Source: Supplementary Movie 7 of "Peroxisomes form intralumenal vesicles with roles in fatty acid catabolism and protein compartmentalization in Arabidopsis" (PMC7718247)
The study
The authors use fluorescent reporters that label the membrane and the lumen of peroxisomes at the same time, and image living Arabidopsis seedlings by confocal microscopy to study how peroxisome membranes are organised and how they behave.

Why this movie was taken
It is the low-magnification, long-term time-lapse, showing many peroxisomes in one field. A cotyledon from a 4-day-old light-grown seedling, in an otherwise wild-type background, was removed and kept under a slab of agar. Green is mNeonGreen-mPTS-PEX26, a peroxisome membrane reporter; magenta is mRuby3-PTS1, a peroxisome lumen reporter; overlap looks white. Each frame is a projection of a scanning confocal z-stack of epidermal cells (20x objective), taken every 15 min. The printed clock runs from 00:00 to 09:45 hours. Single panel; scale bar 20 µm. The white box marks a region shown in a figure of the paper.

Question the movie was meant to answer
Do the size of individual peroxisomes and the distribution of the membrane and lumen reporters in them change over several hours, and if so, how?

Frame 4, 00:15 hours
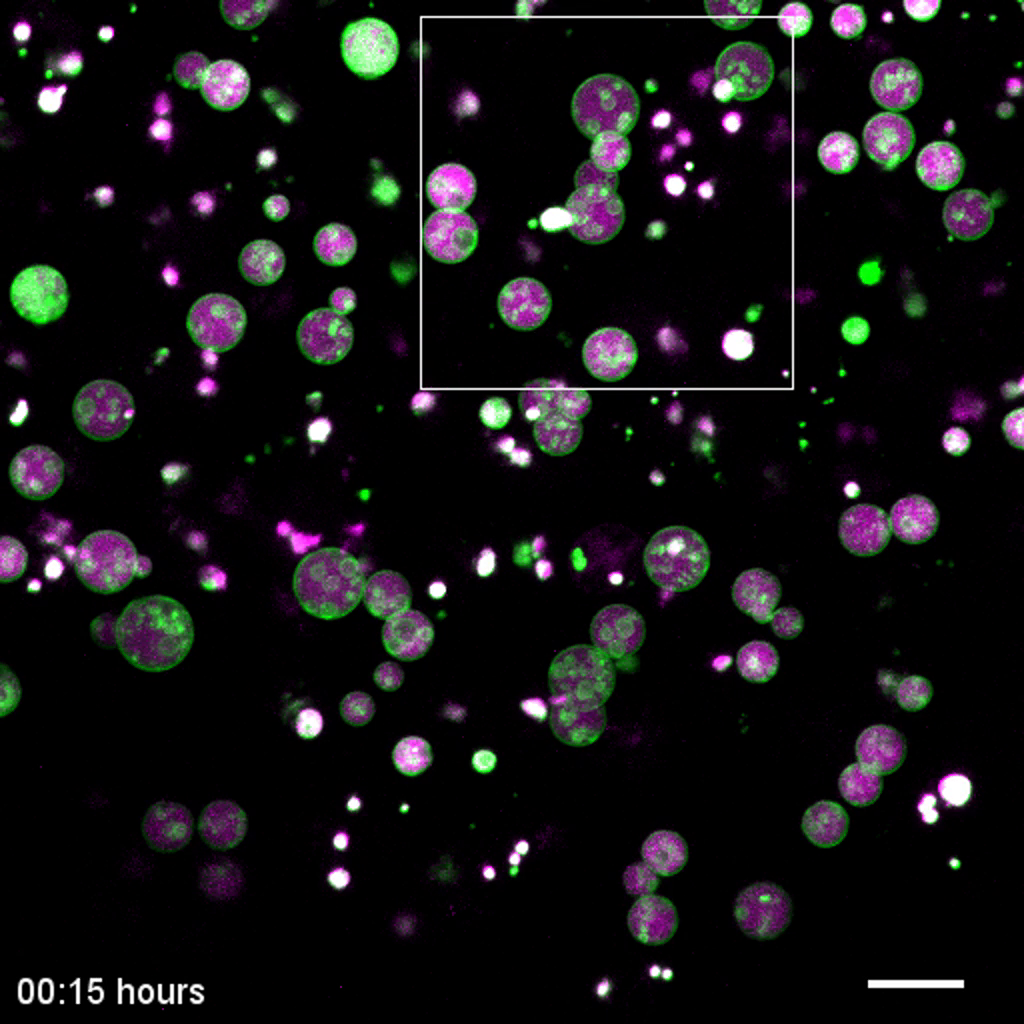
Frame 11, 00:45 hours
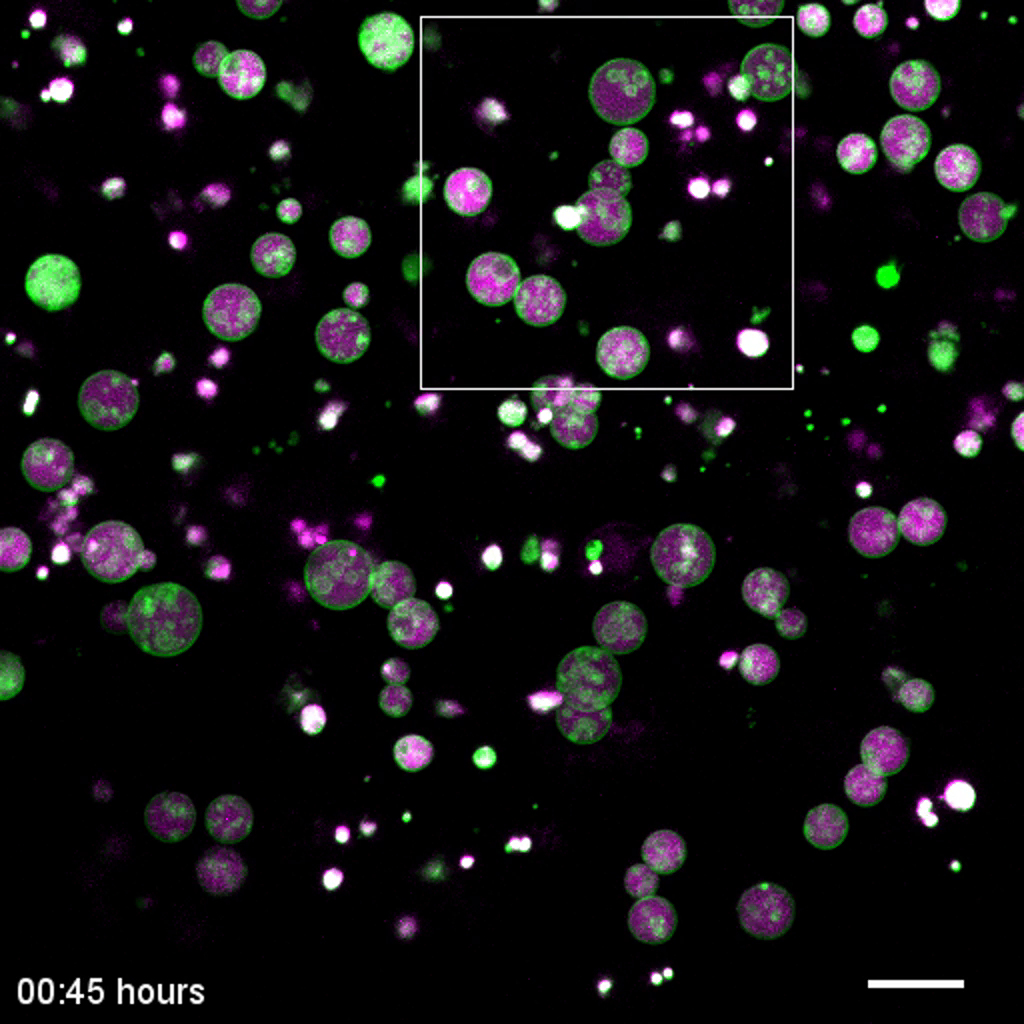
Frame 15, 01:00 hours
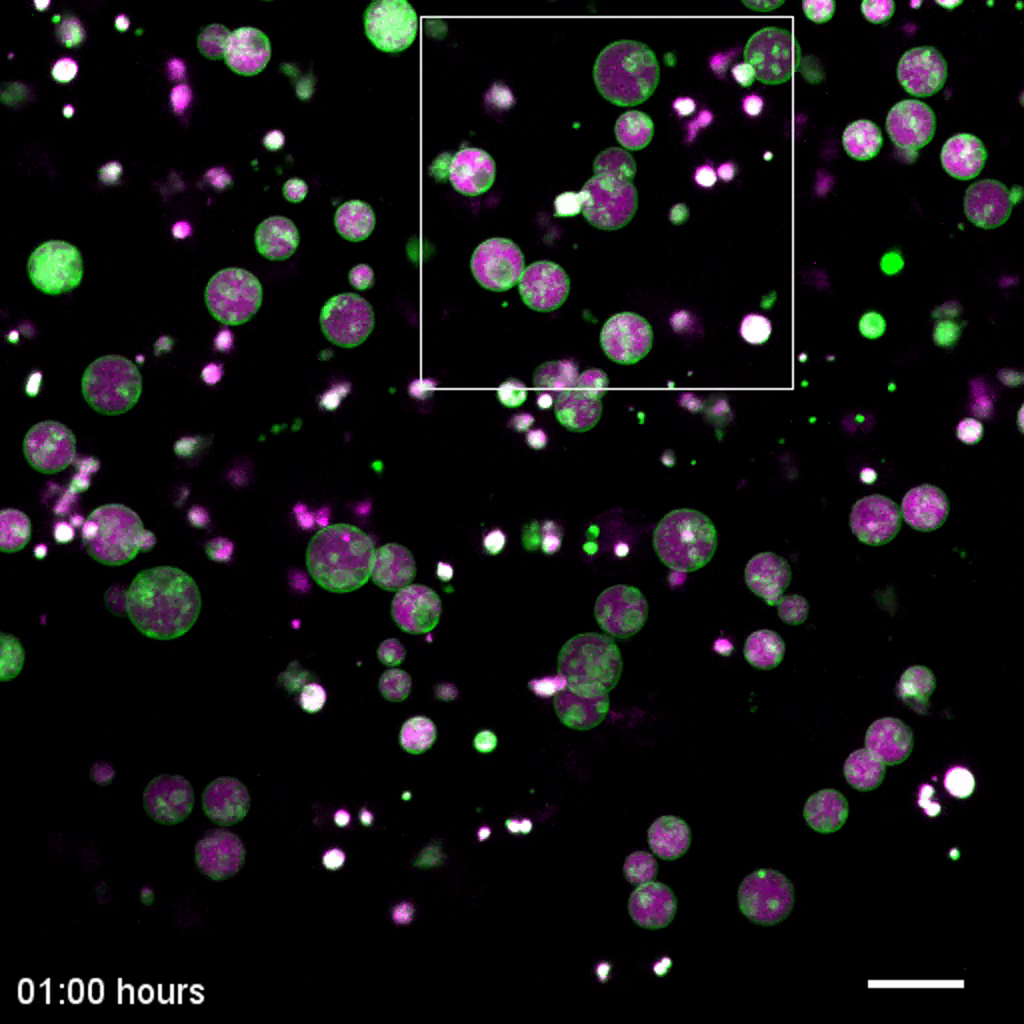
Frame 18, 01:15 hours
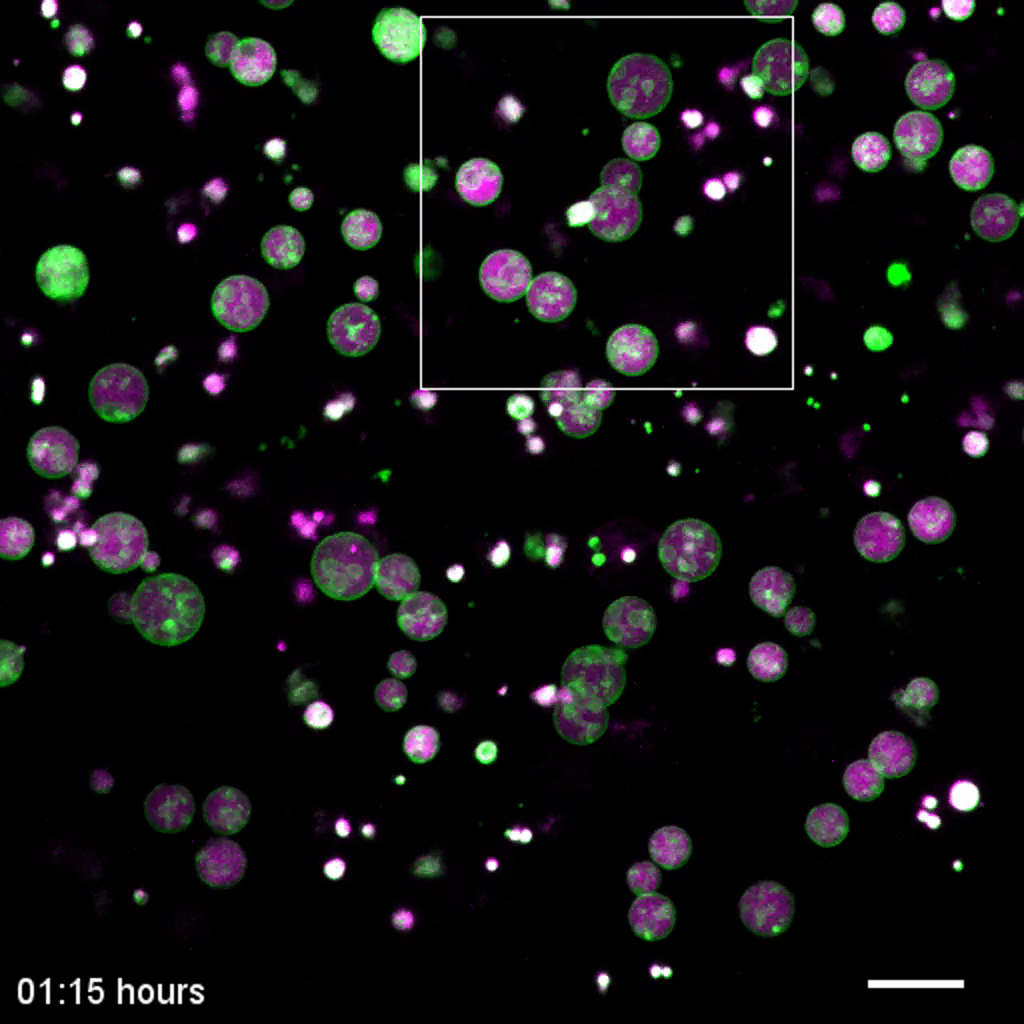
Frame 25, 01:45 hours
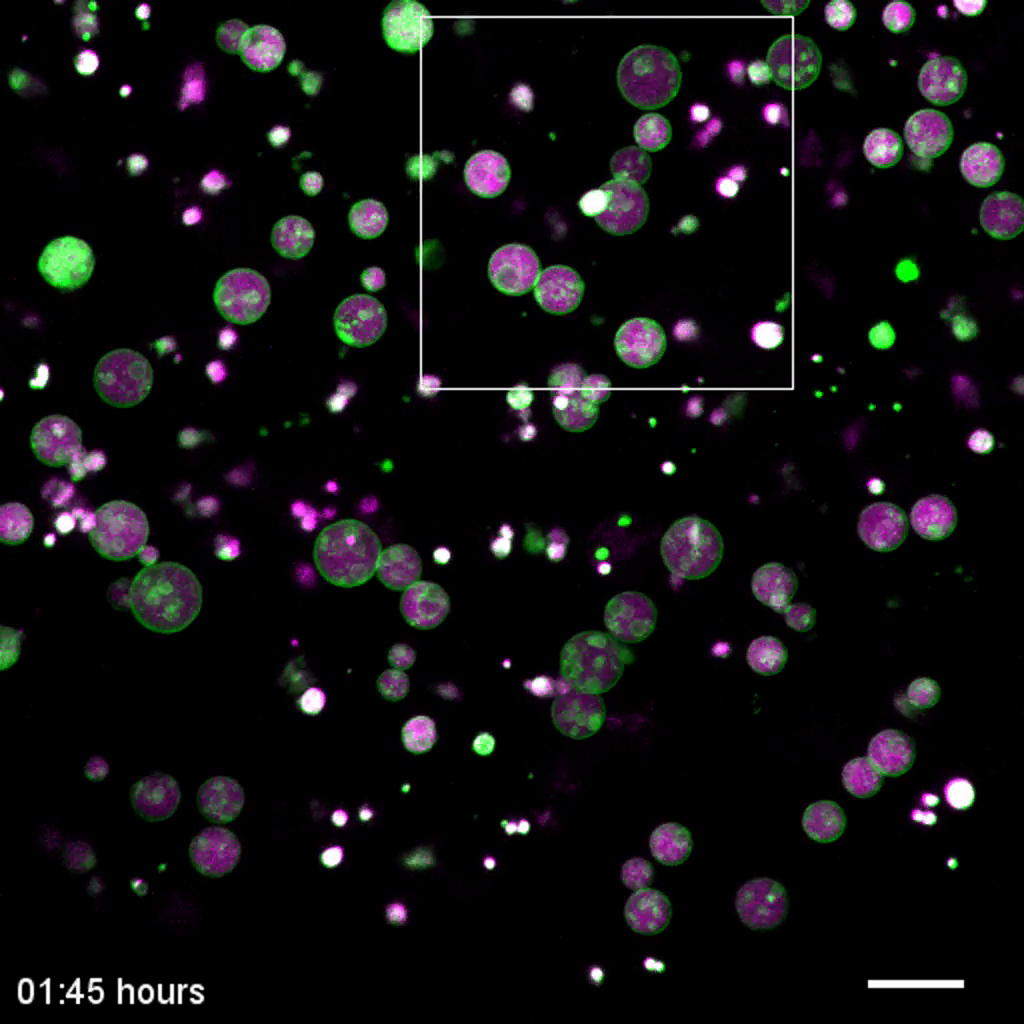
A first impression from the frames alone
Lumen-poor, membrane-ringed compartments keep their size while their hosts shrink around them. Seen: one member of the boxed pair and the lone boxed peroxisome each carry a round compartment that excludes the lumen reporter and is ringed by membrane reporter. By my earlier measurements the first stays about 4-5 µm wide while its host goes from about 12 to 8 µm; the second stays about 3-3.5 µm while its host goes from about 10 to 6 µm. They move within their hosts for hours. Inference: whatever removes volume from the matrix does not act equally on the compartment. It may be a sealed vesicle holding cytosol or oil, or it may be refilled by smaller vesicles fusing with it. Vesicles inside plant peroxisomes are the background idea; the unequal size control is the part worth a second look.

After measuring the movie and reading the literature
Inner vesicle shrinks less than its peroxisome
In three of three shrinking plant peroxisomes where a large marker-free internal bubble could be measured, the bubble shrank much less than its host or not measurably, though whether it is sealed was not tested.

First, the limits. No cytosolic marker, bleaching test, raw z-stack or fast imaging is available, so whether the compartment is sealed, is one vesicle throughout, or holds cytosol is untested.

Young Arabidopsis peroxisomes swell to about 10 µm, then shrink as they fill with intralumenal vesicles (ILVs). The first reader saw two boxed peroxisomes whose lumen-poor compartment did not shrink with the host. I fitted the host outline and a dark disk in the lumen channel at each distinct time point.

The compartments are plain to see. In the paired host the host falls from 11.0 to 7.9 µm while the hole stays at 4.42 µm; the slope is -0.05, and proportional shrinkage is excluded at every fit-quality cut-off. A second width measure allows slight shrinkage (5.04 to 4.71 µm at one cut-off). In the lone host, 9.9 to 6.2 µm, the hole goes from 3.50 to 3.33 µm, and once clearly visible it does shrink mildly (slope 0.44). The membrane rim is clear early but is lost in matrix signal late in the paired host.

Projections could mislead, so I simulated hosts with constant and proportional vesicles; the fitter told them apart in maximum and mean projections and found no large hole in the neighbouring host.

Movie 6, from another microscope, adds one host shrinking from about 5.0 to 3.7 µm while its hole goes from 2.05 to 2.37 µm, with wide scatter. A further Movie 6 host gave no reliable answer: its fitted ring was 1.64 µm at first and 1.28 µm at the end, with visible misfits. So the claim rests on 3 of 3 measurable, hand-picked hosts in two recordings; my survey could not say how common they are.

The best reading is a large ILV, closed off from a matrix that is losing volume. It wanders inside the host and can lie near its centre, against an organelle pressing in from outside. The paper shows PTS1-free ringed ILVs in cross-section and no neutral lipid in ILVs. Fusion with small ILVs balancing a loss is not excluded.

The paper plots host diameters from this very region but, in what I read, never one ILV through time. The nearest other paper opened, on giant moss peroxisomes, showed nothing similar in a word search; other searches found nothing closer. The unequal shrinkage appears unreported, yet it fits the authors' own invagination model, so its interest is moderate.

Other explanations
1. Steady state by fusion of small ILVs into a compartment that would otherwise shrink (about 17%). For: many small ILVs early, fewer resolved later. Against: no fusion seen, but 15-min sampling could miss it; packing also hides small ILVs.

2. Projection or fitting bias: a shrinking vesicle looks constant because less matrix lies above and below it later (about 9%). For: hole depth rises with time; optical slice 2.1 µm; the half-depth measure shows slight shrinkage. Against: in simulation a proportional vesicle is read as smaller in maximum and mean projections; the 100x spinning-disk Movie 6 host agrees.

3. Different vesicles at different times (about 5%). Against: one dominant hole with narrow spread in P (SD 0.31 µm).

4. Deep infolding with a narrow neck, or an outside organelle pressed in (about 6%). Against: the hole moves around and comes within 1.1-1.5 µm of the host centre. A narrow, mobile neck is not excluded.

5. Oil droplet or dense protein body (about 3%). Against: ILVs lack MDH stain in the paper, not tested on these objects.

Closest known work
PMC7718247 (source paper, opened): same organelles, host shrinkage, large PTS1-free ILVs. What is left as new is only the comparison of one ILV's size with its host's over hours.

PMC4738463 (giant peroxisomes in a moss pex11 mutant, opened with a word search): giant peroxisomes; searching for vesicle, internal, inclusion and lumen returned only a background passage on lipid vesicles in vitro.

PMC7004041 and PMC2577128 (multivesicular endosome reviews; openings only, not opened): ILVs of another organelle. Rinaldi et al. 2016, cited by the authors, not opened.

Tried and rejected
Field-wide hole survey: 3 of 54 hosts at 0.75 h and 2 of 24 at 9 h, but it missed P and L, so it gives no frequency. First track of P lost the host and was rebuilt from its neighbour. Ring fit in a second Movie 6 host is unreliable. Using all fits without a quality cut adds wrong small holes and widens the intervals. A check returned no numbers and was rerun as checks. Repeated frames are display padding; saturation is about 1% of pixels or less.

